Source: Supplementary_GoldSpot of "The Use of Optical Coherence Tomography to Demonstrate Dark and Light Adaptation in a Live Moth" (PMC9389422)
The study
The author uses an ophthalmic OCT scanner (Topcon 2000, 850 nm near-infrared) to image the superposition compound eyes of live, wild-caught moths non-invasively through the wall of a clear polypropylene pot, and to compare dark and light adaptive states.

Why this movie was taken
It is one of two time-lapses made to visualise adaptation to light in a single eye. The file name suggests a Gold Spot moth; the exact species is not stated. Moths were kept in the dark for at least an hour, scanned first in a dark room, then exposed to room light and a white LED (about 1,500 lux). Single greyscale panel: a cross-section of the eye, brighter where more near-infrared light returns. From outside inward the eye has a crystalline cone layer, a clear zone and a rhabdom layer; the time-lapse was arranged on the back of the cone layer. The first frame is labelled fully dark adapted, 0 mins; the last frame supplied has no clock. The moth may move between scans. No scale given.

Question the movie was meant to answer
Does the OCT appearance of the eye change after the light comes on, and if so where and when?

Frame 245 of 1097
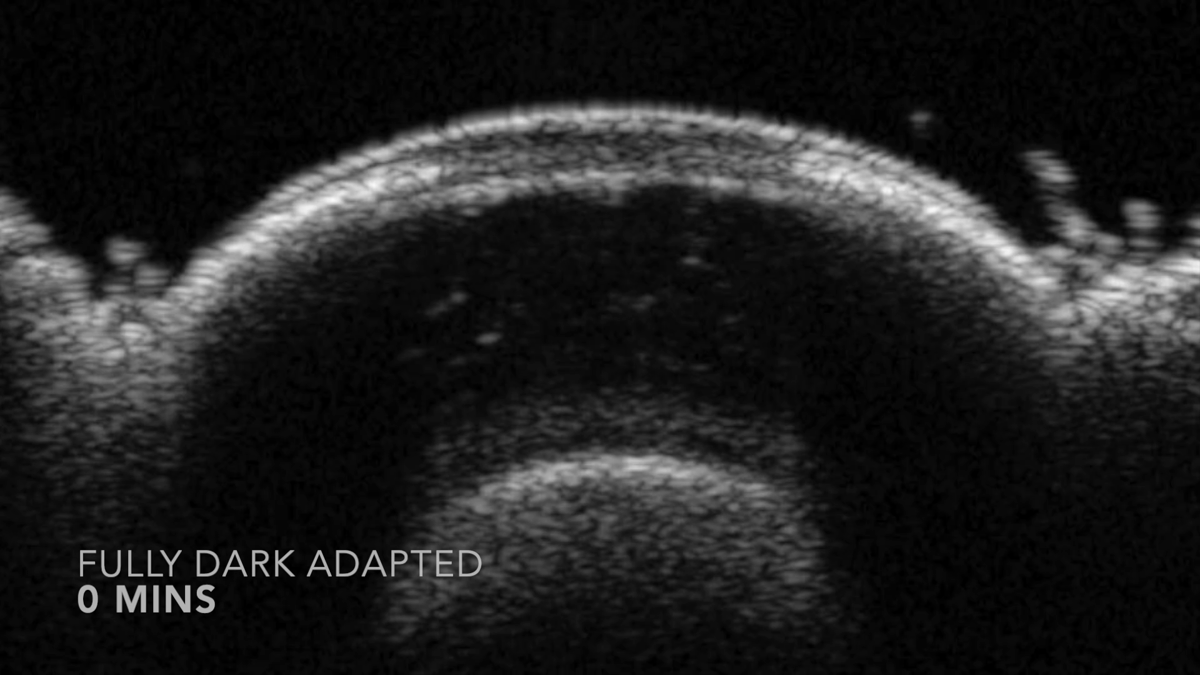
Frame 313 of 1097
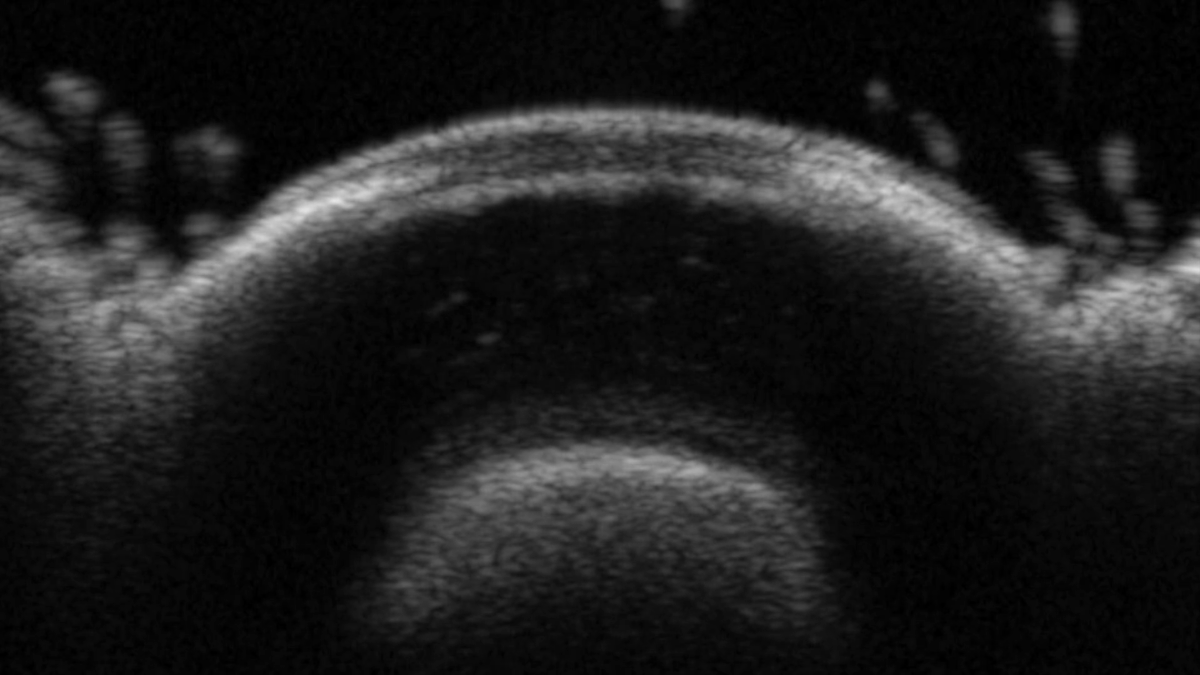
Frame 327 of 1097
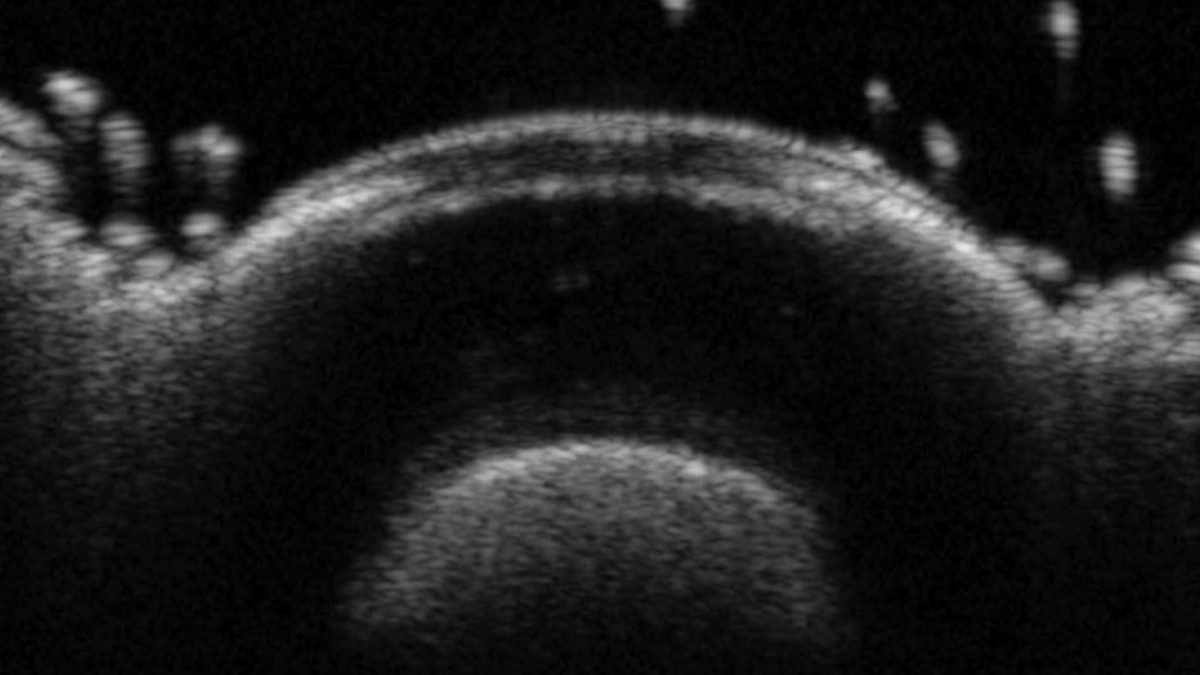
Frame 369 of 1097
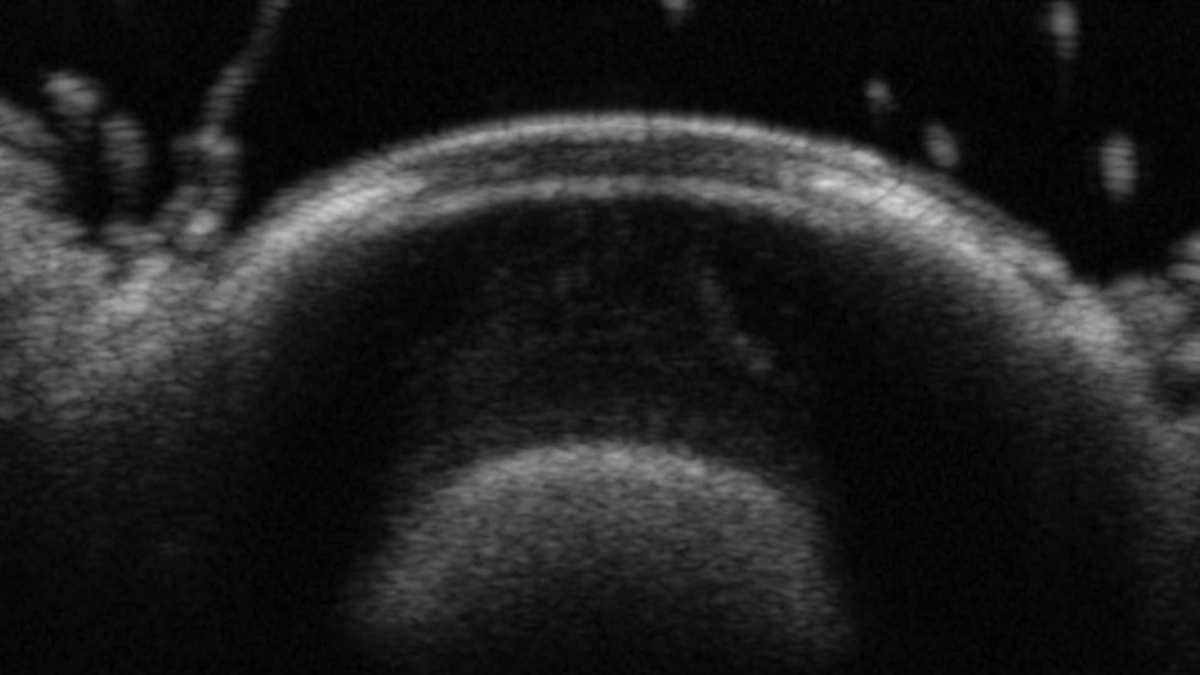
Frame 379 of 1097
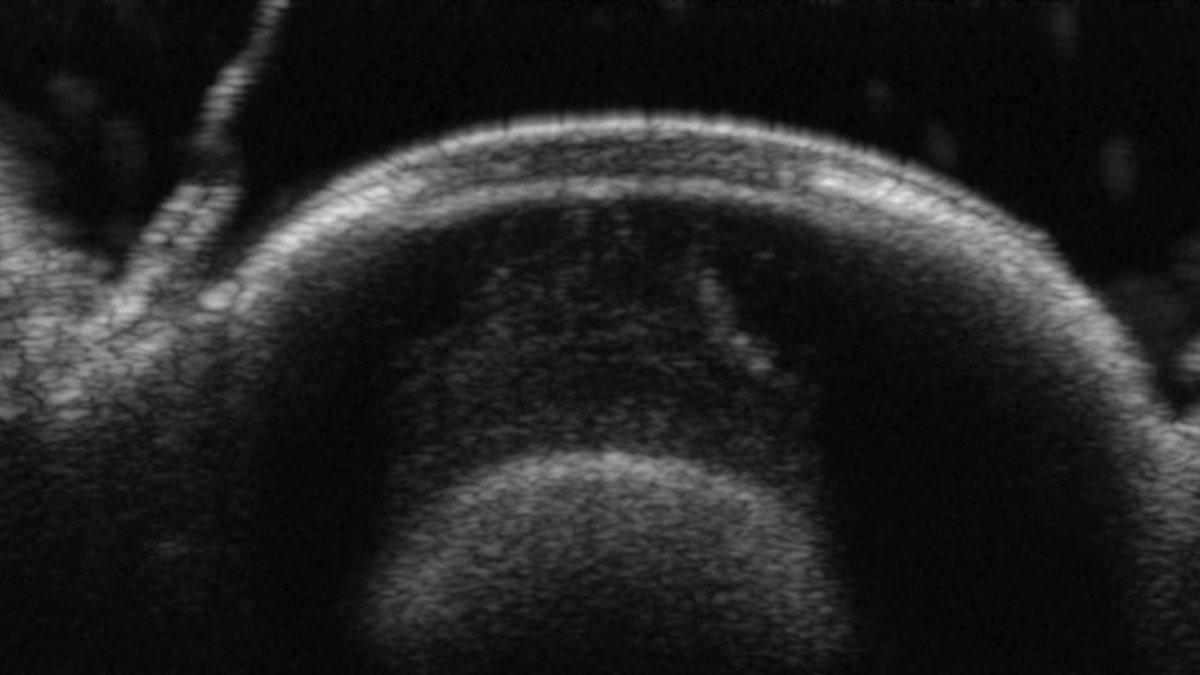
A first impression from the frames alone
The cone layer seems to darken as the band behind it brightens, then refills by 90 minutes. Seen: in the 0- and 90-minute dark scans the space between cornea and cone edge is filled with mid-level grainy scatter. In the 18-, 21- and 25-minute light scans it looks like a dark lens-shaped pocket, with the new band behind it. At 41 minutes of recovery it is still fairly dark, crossed by fine lines. The notes followed only the gain behind the cones. Established: in superposition eyes screening granules lie between the cones in darkness and move inward in light. Inference: scatter lost between cones while gained behind them would be a stronger signature of granule transport than the band alone. The pocket already looks somewhat dark in some 3-6.5 minute scans, so it could be either an early sign or a section effect.

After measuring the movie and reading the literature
Moth cone layer shows no measurable light darkening
In one moth's eye the outer lens layer looks dark in some light-adapted scans, but equally dark scans come before adaptation and equally bright ones at full adaptation, so these edited films do not show pigment leaving that layer.

In darkness a nocturnal moth keeps screening granules between its crystalline cones; in light they move inward. The first reader saw the cone layer empty as the band behind it brightened, then refill: the missing half of that transport. First, what cannot be tested: these are contrast-edited 8-bit films of one eye each, with no raw backscatter, registered sections, constant-dark eye or histology.

I flattened each scan to the cornea and read brightness with depth. Part of the impression holds: 2 of the 3 named light scans, 21 and 25 minutes, are about 22 grey levels dimmer than the first dark scan. The sequence does not. The 3- and 6.5-minute pockets (34) are dimmer still, before a strong band. The 18-minute pocket (69) and that of the fully light-adapted eye at the start of recovery (69.5) match the dark scan (67.5). The 41-minute pocket, described as fairly dark, is the brightest. None of 4 light scans falls below the range of the 5 dark-like scans. Pocket and band are not inversely related (rho +0.24, p=0.48), although the same method finds the band (82 grey) and the fading rhabdom (rho -0.77).

In Gold Spot the pocket follows cornea brightness in the same scan (rho +0.83). In Yellow Underwing it does not (-0.12), so a common gain is not a general explanation; section differences are my inference there. None of that moth's 9 light scans falls below its dark range or median, though 6 of 9 are below its first dark scan. After correction its pocket is brighter in light (+10.8, p=0.018), opposite to the claim, but not under another normalisation.

Why does a pocket catch the eye? The dark lens is darker than both its flanks in 11 of 11 and 17 of 17 scans, dark or light, and looks the same in the skipper, which does not move pigment this way. Contrast at its inner edge rises with the band (+0.82, +0.79). That beam angle draws the lens is inference.

How small a loss would be missed? An artificial loss was detected at 15 grey levels in Gold Spot, not at 10; in Yellow Underwing it took 20-30. A smaller real loss stays possible.

The paper, all seven figures of which I opened, describes only clear zone and rhabdoms. Histology in Grapholita molesta already shows pigment leaving the cones. The anatomy is known; in these two eyes the films do not show it within the cone layer. Nothing positive is left as new.

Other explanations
1. Granules leaving the inter-cone space lower cone-layer scatter enough to be seen. For: established anatomy; 2 of 4 Gold and 6 of 9 Yellow Underwing light scans are below the first dark scan; 21 min remains low after cornea regression (-7.7, but the dark-like 4 min is -8.1). Against: 0 of 4 and 0 of 9 are below the dark range, no inverse relation in either movie, R0 equals the dark scan. About 5%.

2. A real loss smaller than the detection limit, or masked by compression, contrast editing or spill from the band. For: limit is about 15 grey in Gold Spot and about 20-30 in Yellow Underwing, where injected losses must first cancel the positive offset. Against: depthwise difference in Gold Spot, cornea subtracted, is +2 to +9 grey at 28-46 px, no sign of loss. Untestable with these files. About 15%.

3. A real gain of cone-layer scatter in light. For: Yellow Underwing p=0.018 after regression. Against: Gold Spot p=0.19, and not seen with cornea subtraction. About 5%.

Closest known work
PMC9389422 (source, opened): same movies; reports the clear-zone band and rhabdom loss, no cone-layer measurement.

PMC10883378 (passages opened), Grapholita molesta: nearest for the claimed mechanism. Histology shows pigment surrounding the cones from cornea to proximal tip in dim light and moving proximally in bright light. Same expected movement; fixed tissue, a different moth, no OCT.

PMC10889546 (passages opened), Mythimna separata: cites pigment migration into the clear zone as classical; cone and tract lengths do not change markedly. No OCT.

PMC5575869 and PMC13086707: seen in search only. No other insect compound-eye OCT study appeared in my searches.

What is left as new: nothing positive; only the measurement that these two films show no cone-layer loss above their detection limit.

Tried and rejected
Half-widths 50, 80, 120, 150 px: no significant inverse pocket-band relation. Ratio to cornea, difference from cornea and regression on cornea: none inverse with band. Ratio to inner edge: rho -0.40, p=0.22 at 80 px and -0.55, p=0.077 at 150 px, in the claimed direction, but the inner edge merges with the band and so is not an independent reference. Raw mean +3.8 in the claimed direction, p=1.0.

Column-block bootstrap, pocket/cornea: D0 0.48-0.58, 3 min 0.30-0.38, 21 min 0.36-0.43, 25 min 0.34-0.43, R0 0.48-0.54; 21 and 25 min really are below D0, but so is 3 min, and R0 overlaps D0.

A 40 dB linearisation (assumed scale) gave no trend. Permutation with injected losses set the detection limit and replaces my earlier figure of 7 grey, which was too optimistic. Yellow Underwing group tests differ slightly with inclusion of the last recovered scan: residual +10.8 (p=0.018) without it, +12.2 (p=0.005) with it.

